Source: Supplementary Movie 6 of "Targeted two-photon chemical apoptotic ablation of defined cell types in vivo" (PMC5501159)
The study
The authors developed 2Phatal, in which a femtosecond two-photon laser briefly scans a small square over one nucleus to bleach a DNA-binding dye, aiming to kill single chosen cells. They film the same cells afterwards in the living brain.

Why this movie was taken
It follows astrocytes in the cortex of adult Aldh1L1-EGFP bacTRAP mice, imaged through a cranial window under anaesthesia. Red: SR101, a dye taken up by astrocytes. Green: EGFP-L10a, a tagged ribosomal subunit made in astrocytes, labelling ribosomes in cytoplasm and nucleoli. Blue: Hoechst 33342 (H33342), nuclei; this is the dye that is bleached (775 nm, 8 × 8 µm region, typically 10 s). Layout: merge top left, SR101 top right, EGFP-L10a bottom left, H33342 bottom right. The movie opens with a title card; the last frame is labelled 5d (days). Related data were taken before, just after and daily after bleaching. Scale bar 10 µm. It is unsure whether one or several cells, or an unbleached control, are shown.

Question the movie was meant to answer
Do the ribosome label, the SR101 label and the nucleus of an astrocyte change over the days after bleaching, and if so when and how?

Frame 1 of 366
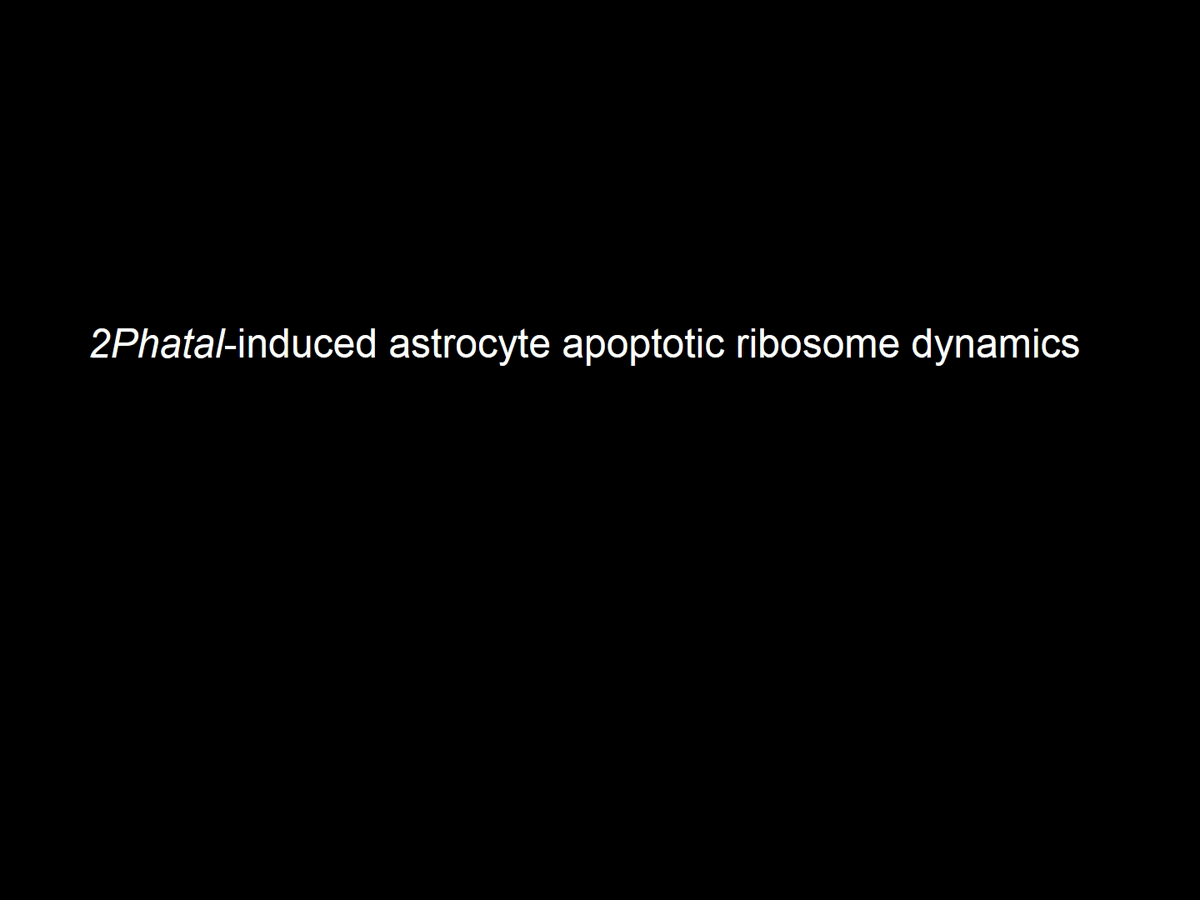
Cortical astrocytes are the subject here: bushy glial cells whose fine processes wrap synapses and blood vessels, clear potassium and glutamate, and depend on steady protein synthesis to do so. In these mice, the Aldh1L1 regulatory sequences drive EGFP-L10a, which is built into the large ribosomal subunit. It should therefore mark nucleoli, where subunits are assembled, and the cytoplasm, where ribosomes translate. SR101 fills the astrocyte body and processes, and Hoechst sits in the DNA of every nucleus, including those of neurons and other glia.

The experiment bleaches Hoechst in one nucleus. Excited DNA-bound dye probably generates reactive oxygen species that damage the DNA, leaving the membrane and neighbours largely intact, so any death should come from the cell's own programme over hours to days rather than from immediate rupture. If that programme is apoptosis, chromatin should condense, the soma shrink and ribosome distribution change, perhaps with nucleolar disruption as rRNA synthesis fails. Simple dye loss would dim Hoechst without these changes.

No cell is visible yet. The frame is a title card naming "astrocyte apoptotic ribosome dynamics", which states the authors' interpretation; the astrocytes' starting condition, and whether they die by apoptosis, remain to be seen.

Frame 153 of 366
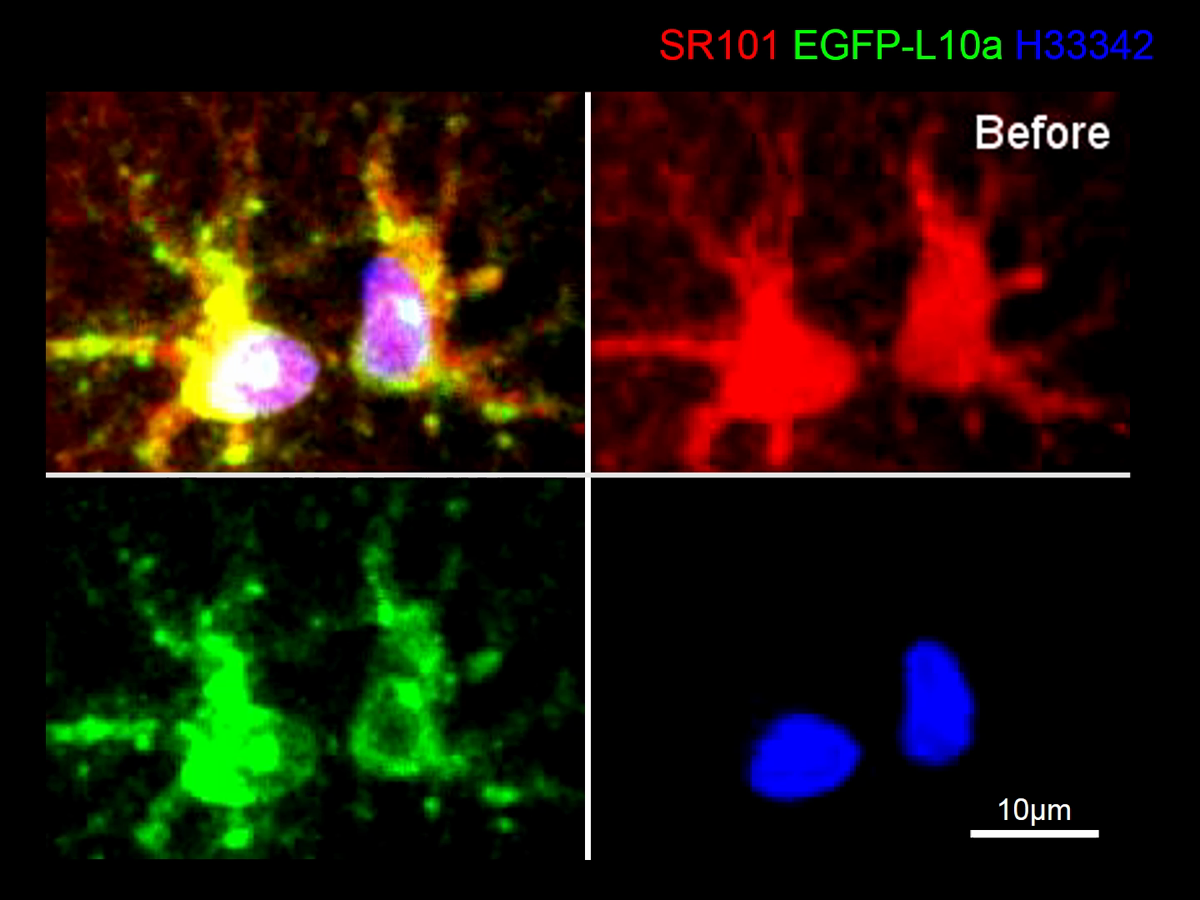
Before bleaching, two neighbouring astrocytes look healthy and give the baseline. SR101 fills each soma and its tapering branches without beading or fragmentation, and each cell has one smooth, oval nucleus 9–10 µm long. Hoechst looks almost uniformly bright, so these nuclei are not shrunken or broken up, though the display is too saturated to show fine chromatin texture.

EGFP-L10a shows working ribosomes and probably their assembly sites. It is dense in the cytoplasm around the nucleus and weaker in the nucleoplasm, with a bright spot over each nucleus that fits a nucleolus. In the left cell that spot partly merges with bright cytoplasm. The label continues into the branches as separate puncta, where SR101 is more continuous; these may be ribosome clusters supporting local translation, as described in astrocyte processes elsewhere (PMC9624251).

The left cell carries more ribosome label, so later changes should be judged against each cell's own start. Nothing here shows which cell will be targeted, or whether one is a control.

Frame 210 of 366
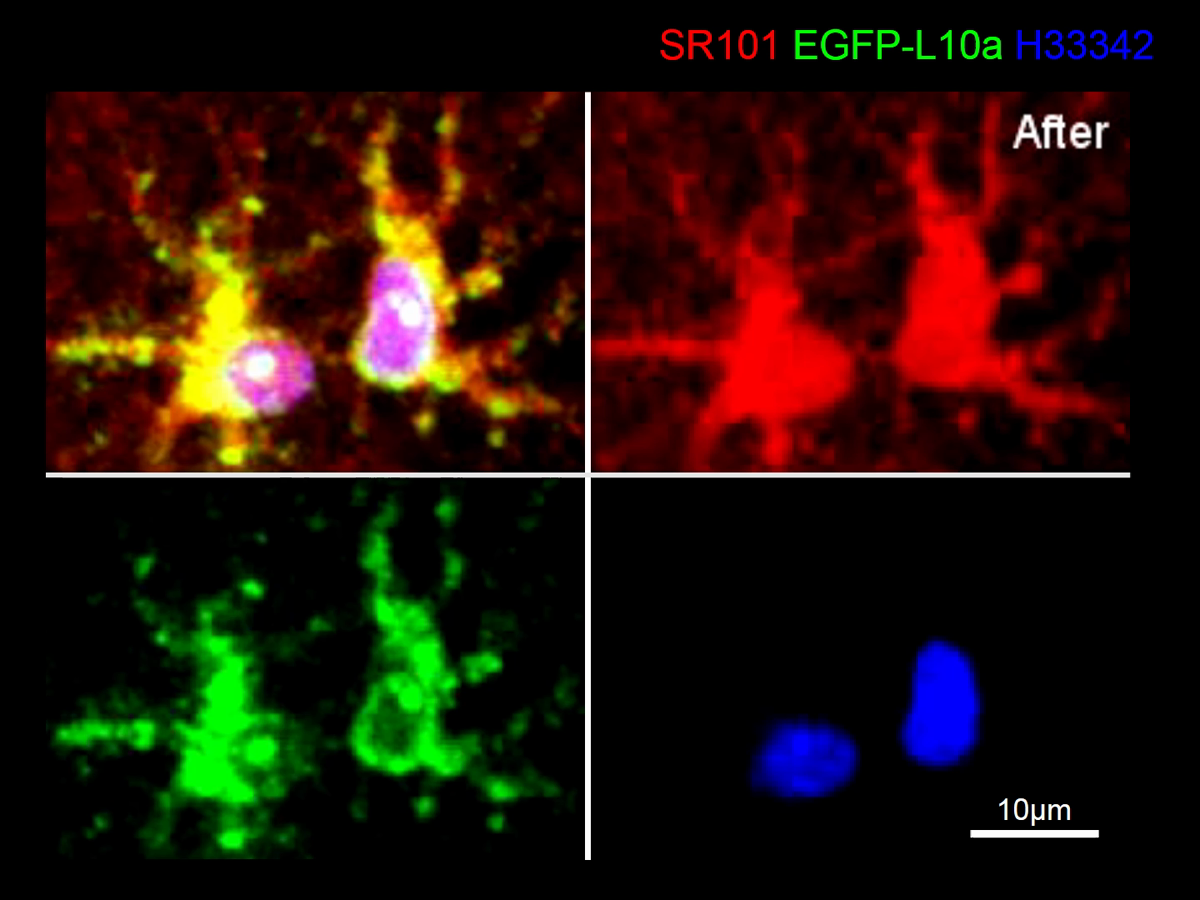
The left astrocyte has now been targeted: its Hoechst signal drops by at least two fifths and turns patchy, while the nucleus next to it stays uniformly bright, making the right cell an internal, unbleached neighbour. Dye loss confined to one nucleus fits the focused laser scan. The brighter patches are probably chromocentres, the AT-rich heterochromatin that binds most Hoechst in mouse nuclei, unmasked now that the display is no longer saturated. They need not mean apoptotic condensation, and the smaller outline may only reflect dim edges.

The targeted cell has not ruptured. SR101 still fills its soma and main branches, so any damage is so far hidden, probably as photochemical injury to DNA. EGFP-L10a remains in cytoplasm and branches, and its nuclear spot is now a distinct round body, strengthening its reading as a nucleolus. Ribosome label is roughly a third weaker, mainly over that nucleus rather than in the cytoplasm beside it, whereas the neighbour's is slightly stronger; partial EGFP bleaching in the scanned square or a focus shift is likelier than ribosome loss this soon.

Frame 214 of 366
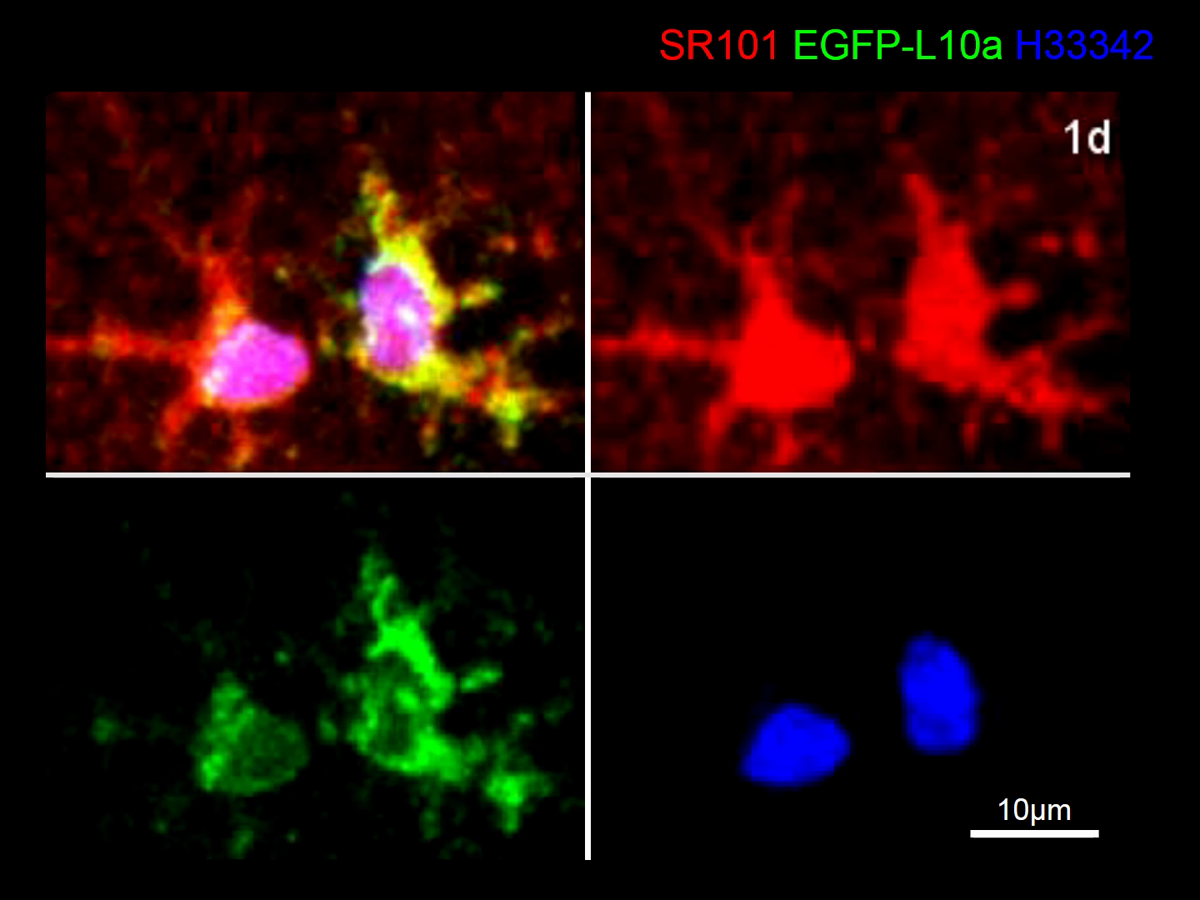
Within a day, the targeted astrocyte has lost much of its ribosome label while keeping its overall form. EGFP-L10a is much dimmer around the nucleus and nearly gone from the branches, and the bright nucleolar body has given way to a faint haze across the nucleus. The label was still strong just after the scan, so immediate photobleaching cannot explain this. DNA damage probably shut down rRNA synthesis and dispersed the nucleolus. Ribosomes normally last for days, so stopped production alone is unlikely to clear them this fast; active degradation is a reasonable guess.

The neighbour keeps strong cytoplasmic label, though its nucleolus and finer branches are less distinct, so focus may contribute a little.

SR101 still fills the targeted soma and main branches, arguing against rupture. Its nucleus is bright and even again, without obvious shrinkage or fragmentation. Renewed Hoechst binding, early chromatin compaction or display scaling could explain that. Ribosome loss therefore precedes any clear nuclear collapse.

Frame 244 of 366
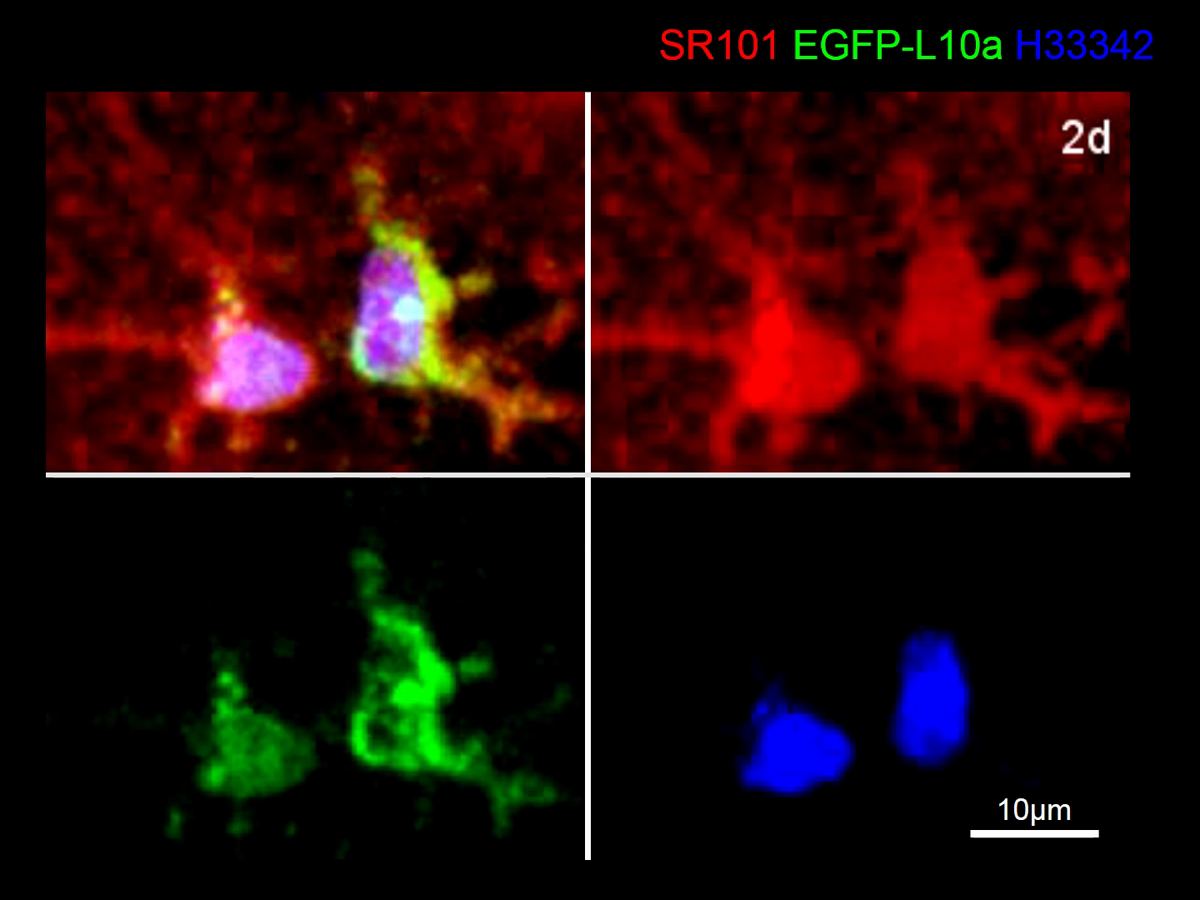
The targeted astrocyte keeps its form, and its remaining ribosome label shifts toward the nucleus. Total EGFP-L10a falls little further after the first day, but cytoplasm and branches keep losing it, apart from a few puncta at the base of one process. The haze over the nucleus strengthens, back to about its pre-bleach nucleoplasmic level, and still shows no nucleolar body. The neighbour's equally Hoechst-bright nucleoplasm does not brighten, so dye bleed-through is unlikely. L10a not assembled into ribosomes has probably spread or built up in the nucleus. In HeLa cells such unassembled protein is normally destroyed by nuclear proteasomes, and it accumulates in the nucleoplasm most when both rRNA synthesis and proteasomes are blocked (PMC1885954).

The neighbour again shows a sharp nucleolus and strong cytoplasmic label, so its blurring at one day was probably focus, and the targeted cell's loss is its own.

SR101 dims in both cells while the background rises, pointing to dye loading rather than leakage. The targeted nucleus keeps its size. Small Hoechst specks beside it could be early DNA fragments, but lysosomal dye or autofluorescence is as likely, so apoptosis remains unproven.

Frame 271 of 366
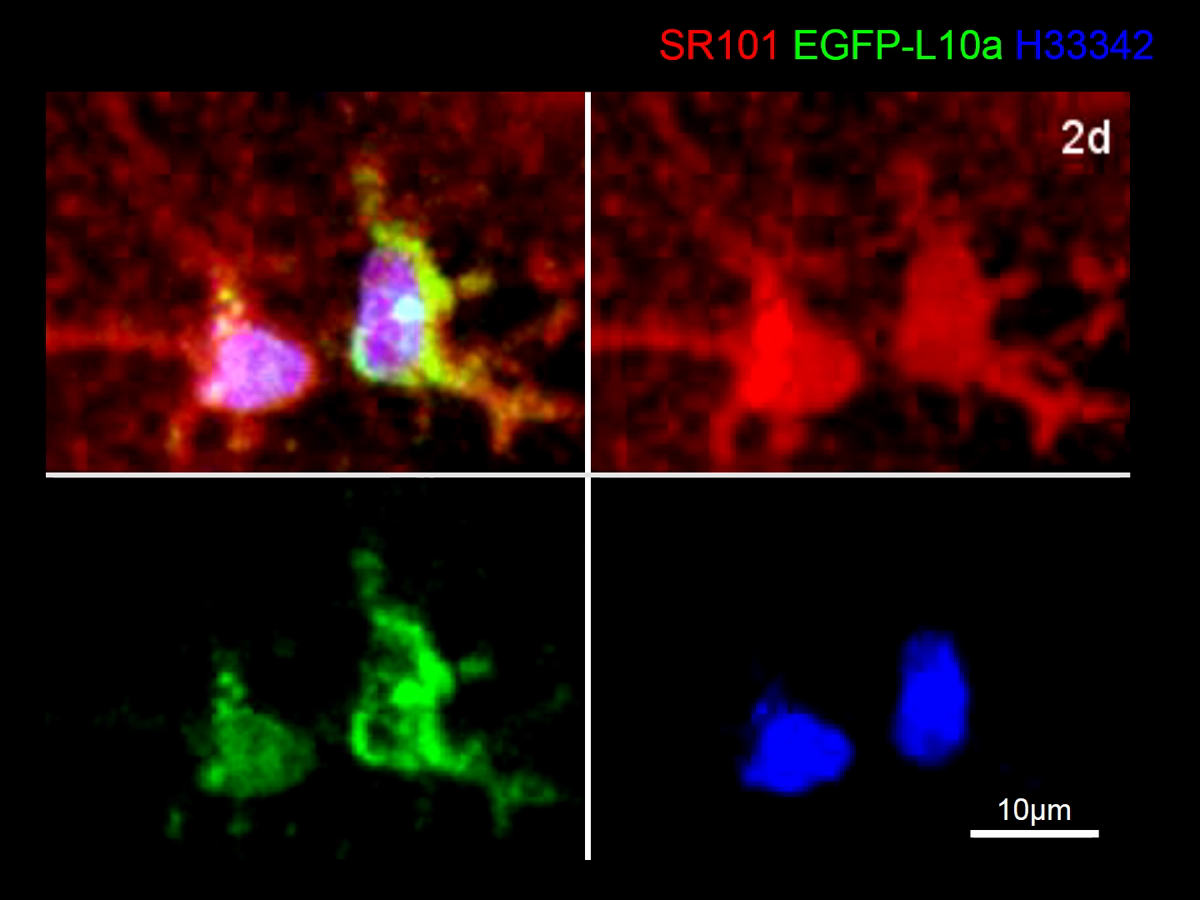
Neither astrocyte changes here, because the movie is still holding the same two-day time point. The pause adds no biological time and cannot show that the targeted cell has stabilised.

The held view does sharpen one point. The targeted soma carries at least as much SR101 as its neighbour, and more at the base of its upper process, while its EGFP-L10a is far weaker. A torn membrane should let both small dye and protein escape, so this mismatch favours a selective loss of ribosome label inside a cell that is still closed, although SR101 could also have been taken up afresh at each session.

My earlier phrase "alive in outline" should be read only as structurally intact, since none of these labels reports viability. Whether the nucleus goes on to condense, as apoptosis would predict, depends on the later days.

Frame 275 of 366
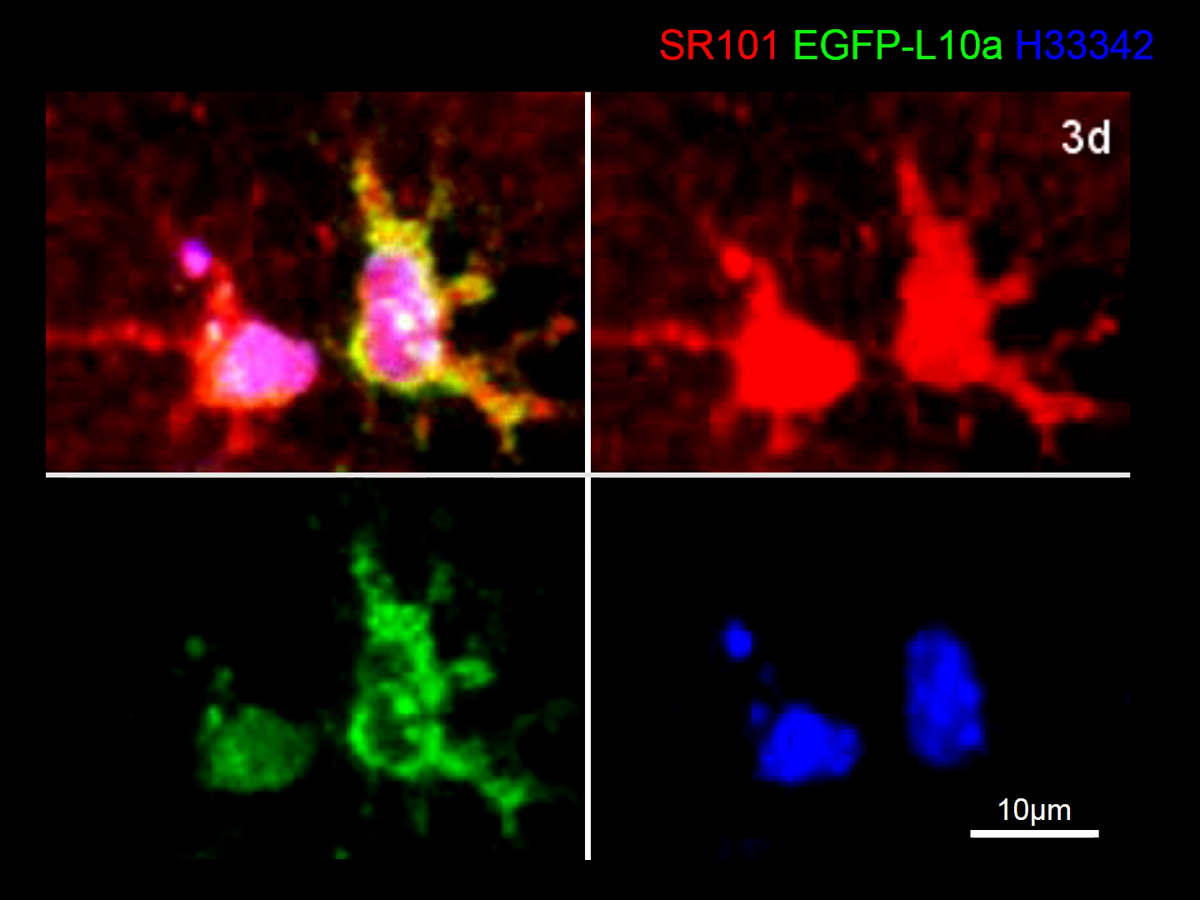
Between two and three days, the targeted astrocyte's processes begin to bead, the first structural sign that it may be dying. The process running away from the neighbour was an even SR101-filled cable and now carries two or three swellings, and the upper process has shortened, with a compact body about 2–3 µm across lying along it. The neighbour's processes stay smooth and keep their extent. Neurons given the same treatment in this study form round apoptotic bodies on their dendrites.

The body is strong in Hoechst and SR101 and faint in EGFP-L10a, with smaller Hoechst specks between it and the nucleus. It is too small for a whole nucleus. Packaged chromatin in a bleb would fit apoptosis, and the main nucleus is more irregular and about a fifth smaller than at two days, whereas the neighbour's is not smaller. However, signal in all three channels could also come from an autofluorescent lysosome or engulfed debris, and nothing shows the body leaving the nucleus.

Little ribosome label remains in the targeted cytoplasm, leaving mostly the nuclear haze, while the neighbour keeps dense cytoplasmic and branch label. SR101 brightens in both cells, so that is probably dye loading. The targeted soma still retains it and is not obviously shrunken, so ribosome loss came well ahead of any soma collapse.

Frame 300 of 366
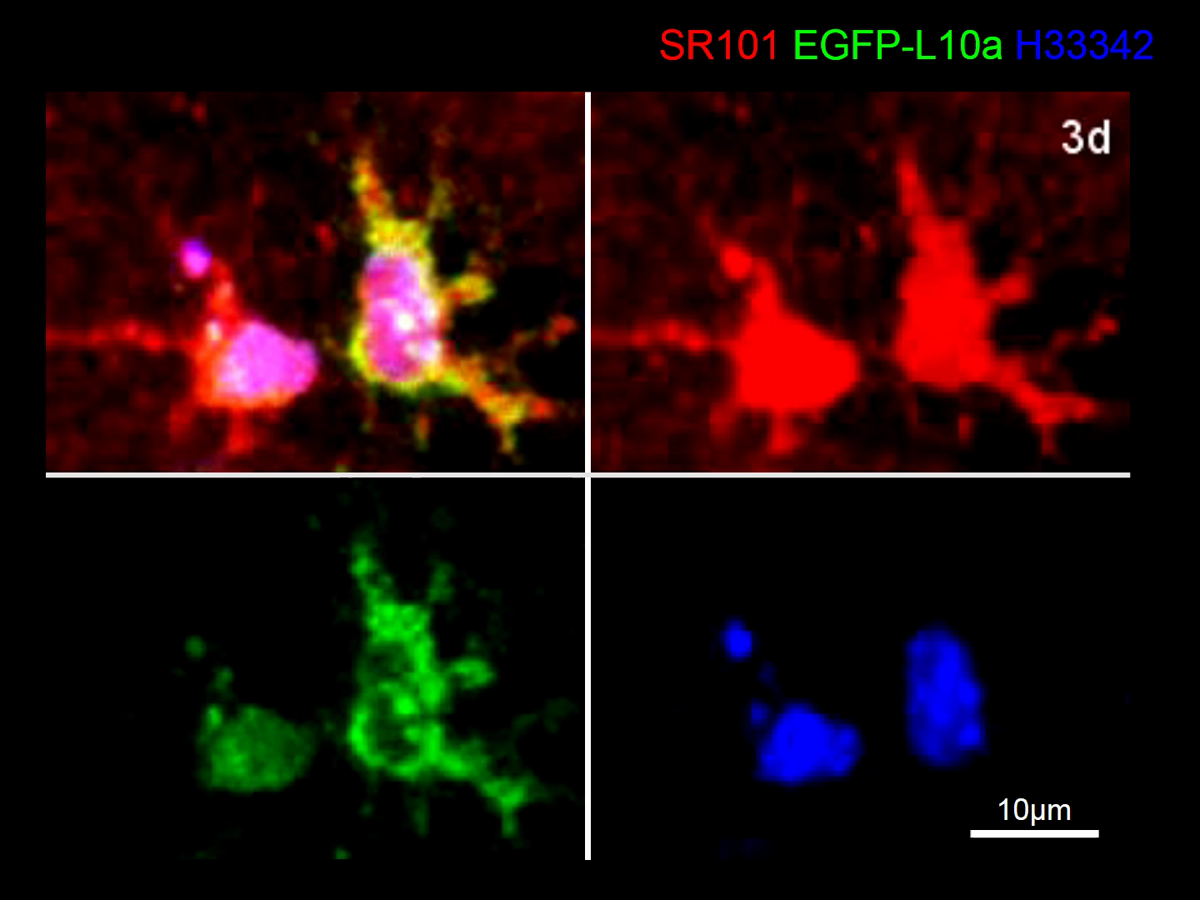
Neither astrocyte changes here, because the movie is still holding the three-day time point. No biological time has passed, so the small Hoechst-positive body staying beside the upper process says nothing about whether it is stable, being shed or being cleared.

The held view does refine my "nuclear haze". The remaining EGFP-L10a in the targeted astrocyte covers the nucleus and also spills slightly past the Hoechst edge into a thin rim of cytoplasm, with no nucleolar body and no brighter perinuclear ring. The neighbour keeps the opposite pattern, with dense cytoplasm and a bright spot within a darker nucleus. The targeted cell has therefore lost the contrast between compartments as well as total label. That would fit L10a no longer held in ribosomes or nucleoli, though out-of-focus cytoplasm above and below the nucleus could add to it. SR101 still fills the soma, so collapse has yet to appear.

